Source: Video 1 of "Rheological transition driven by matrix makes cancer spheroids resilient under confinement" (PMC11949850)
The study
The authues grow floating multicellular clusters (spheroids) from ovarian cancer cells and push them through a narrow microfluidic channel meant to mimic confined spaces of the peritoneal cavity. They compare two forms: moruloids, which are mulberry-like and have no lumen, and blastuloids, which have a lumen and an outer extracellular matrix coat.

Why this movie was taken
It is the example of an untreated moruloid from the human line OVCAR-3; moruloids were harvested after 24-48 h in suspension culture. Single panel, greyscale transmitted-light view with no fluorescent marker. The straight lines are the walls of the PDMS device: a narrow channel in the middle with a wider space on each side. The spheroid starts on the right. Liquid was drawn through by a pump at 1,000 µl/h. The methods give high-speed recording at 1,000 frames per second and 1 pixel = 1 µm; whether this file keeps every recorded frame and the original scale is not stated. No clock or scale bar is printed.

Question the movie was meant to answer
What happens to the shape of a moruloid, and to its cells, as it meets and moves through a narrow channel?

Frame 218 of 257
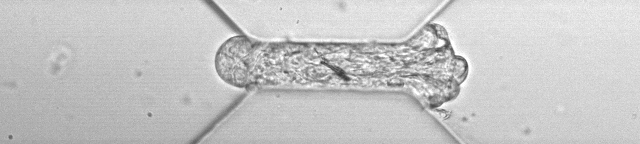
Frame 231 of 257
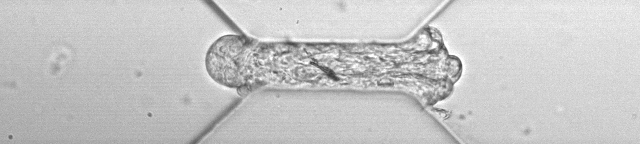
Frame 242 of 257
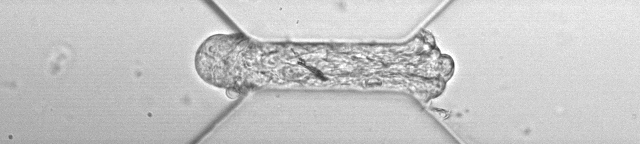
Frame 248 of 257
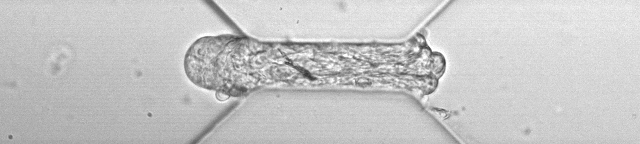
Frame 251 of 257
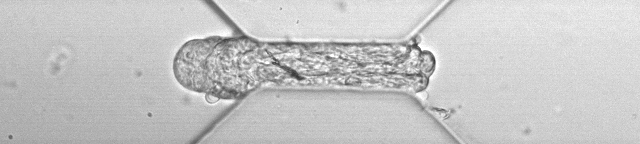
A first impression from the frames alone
A clear bleb-like lobe inflates where tissue leaves wall contact and stays inflated after release. Seen: a small, smooth, thin-edged lobe appears at the exit corner about frames 208-218, is clearly round by 227-235, then keeps a similar size while travelling with the cluster to 257. Established: cell blebs usually expand over seconds. Inference: if frames are 1 ms apart, this lobe fills in tens of milliseconds, so it would be passive pressure-driven inflation with membrane-cortex separation, not ordinary myosin-paced blebbing. It marks the edge of wall contact, where local pressure on the membrane should drop sharply. The alternative is a pre-existing clear lobe that was flattened on the wall and sprang out.

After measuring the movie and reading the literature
Clear bleb-like lobe emerges at channel exit
As one squeezed cancer-cell cluster leaves a narrow channel, a clear round lobe about 13 pixels wide appears on its side; it may simply be an existing lobe rounding up as the wall stops pressing on it, and the video cannot prove that a new bleb inflates.

The tests that would settle what this lobe is could not be run: the wall halo hides the site before frame ~206, there is no membrane or actin label, and the frame interval of the file is unknown. The claim is therefore about one event.

Seen: as this OVCAR-3 moruloid leaves the channel, a clear, thin-rimmed lobe appears on its lower flank just behind the leading cap. It first shows at frames ~206-210, stays against the receding wall until about 233-239, and from 242 to 257 is a free round body of steady diameter, 12.7-14.2 px in 9 of 10 fitted frames and 16.0 px in one. It remains attached to the cluster. Earlier circle fits failed, so no diameter-growth curve exists.

A further measurement followed the lobe's leading rim against the neighbouring tissue. From 210 to 234 the rim stays 11.7-13.4 px ahead of the tracked patch in rows 88-89, while the tissue moves almost 16 px. The rim does not push forward; the lobe extends outward into the space the corner opens. That, the preset chord of ~11-13 px (by eye) and the constant free size favour a lobe that was already there and flattened, but they would also fit a new bleb with a fixed base filling the gap. The outward extension is real, and no lobe is visible at the site before ~206; both count against certainty.

Clear rounded lobes are not special to wall release. Others sit on the rear rim in frames 2-30 and at the entrance corner in 246-257, and one is on the leading tip of the ECM-removed blastuloid from its first frame. None of the five other movies repeats the event, about three being testable, and the opposite exit corner shows only low bumps. A debris crescent on the floor is an unlikely source, as it seems still in place at the end.

Timing does not exclude ordinary blebbing: recording was at 1,000 frames per second and Fig S1 has a millisecond axis, yet Fig S3 and parts of Figs 1 and 4 run over seconds.

The source text passages and Figs 1, 2, 4, 5 and S1-S3 show shape recovery, flow and detachment, not this lobe. Pressure-made blebs in single cells are known (PMC4255193). What remains is a single unlabelled case at a new place, with mechanism untested.

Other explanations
(a) New passive, pressure-driven bleb with membrane-cortex separation as wall support is lost (~25%). For: clear, smooth, near-circular, stays inflated, real outward extension; pressure-made blebs are known in single cells (PMC4255193). Against: 0 of ~3 testable movies and 0 of 1 opposite corner repeat it; fixed leading rim. An inner concentric arc in the lobe may be cortex or an overlapping lobe; undecided. (b) Ordinary myosin-paced bleb (~5%): not excluded by timing. Recording was at 1,000 fps and Fig S1 uses a ms axis, but Fig S3 spans seconds and Fig 1Eii entry times reach ~23 s; Fig 4Di relaxation also runs over seconds, whereas many entry times in Figs 1E, 4E and 5D are well under 1 s. The file's interval is unknown. (c) Small rounded clear cell or vesicle attached to the flank (~10%): detachment is reported in moruloids; brightfield cannot separate it. (d) Channel-floor debris carried out (~2%): the crescent of frame 1 appears nearly in place in frame 257 (template corr 0.81, offset 3 px in x and 2 px in y), so probably stuck.

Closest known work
Nearest opened: PMC4255193, suction on single stem cells raises a membrane bleb at a critical pressure (0.15 kPa, 0.71 kPa after differentiation). Same: bleb under imposed pressure. Different: single cells, inside a pipette. Also opened: PMC12376581, tumour cells including OVSAHO shed nucleus-free fragments 1.17-11.32 um at capillary bifurcations within seconds; there they are shed, here the lobe stays attached. Listed only, not opened: PMC5709380 (blebs under pressure), PMC10045894 (spheroid aspiration chip), PMC13197843 (cluster dissociation), PMC7007555 (blebs under load <10 s), PMC10786721 (cancer cells in constricted channels). What is left as new: only the place, the flank of a multicellular cluster at a channel exit, in one unlabelled event.

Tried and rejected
Circle fit 1 failed throughout; fit 2 used only from 242, since earlier values (8 to 24 px) follow the wall or a short arc. Cap-front threshold tracking non-monotonic, unused. Rim tracking at frames 208 and in rows 90-91 before ~216 jumps between -4 and -19 px and was not used. Lower-limit measure often passes the projected wall edge by several px, so it mixes lobe and halo and is only qualitative. Lamp flicker and particle jitter did not give the frame interval. Upper exit corner: no comparable clear lobe, only low bumps. Floor crescent as source: unlikely.

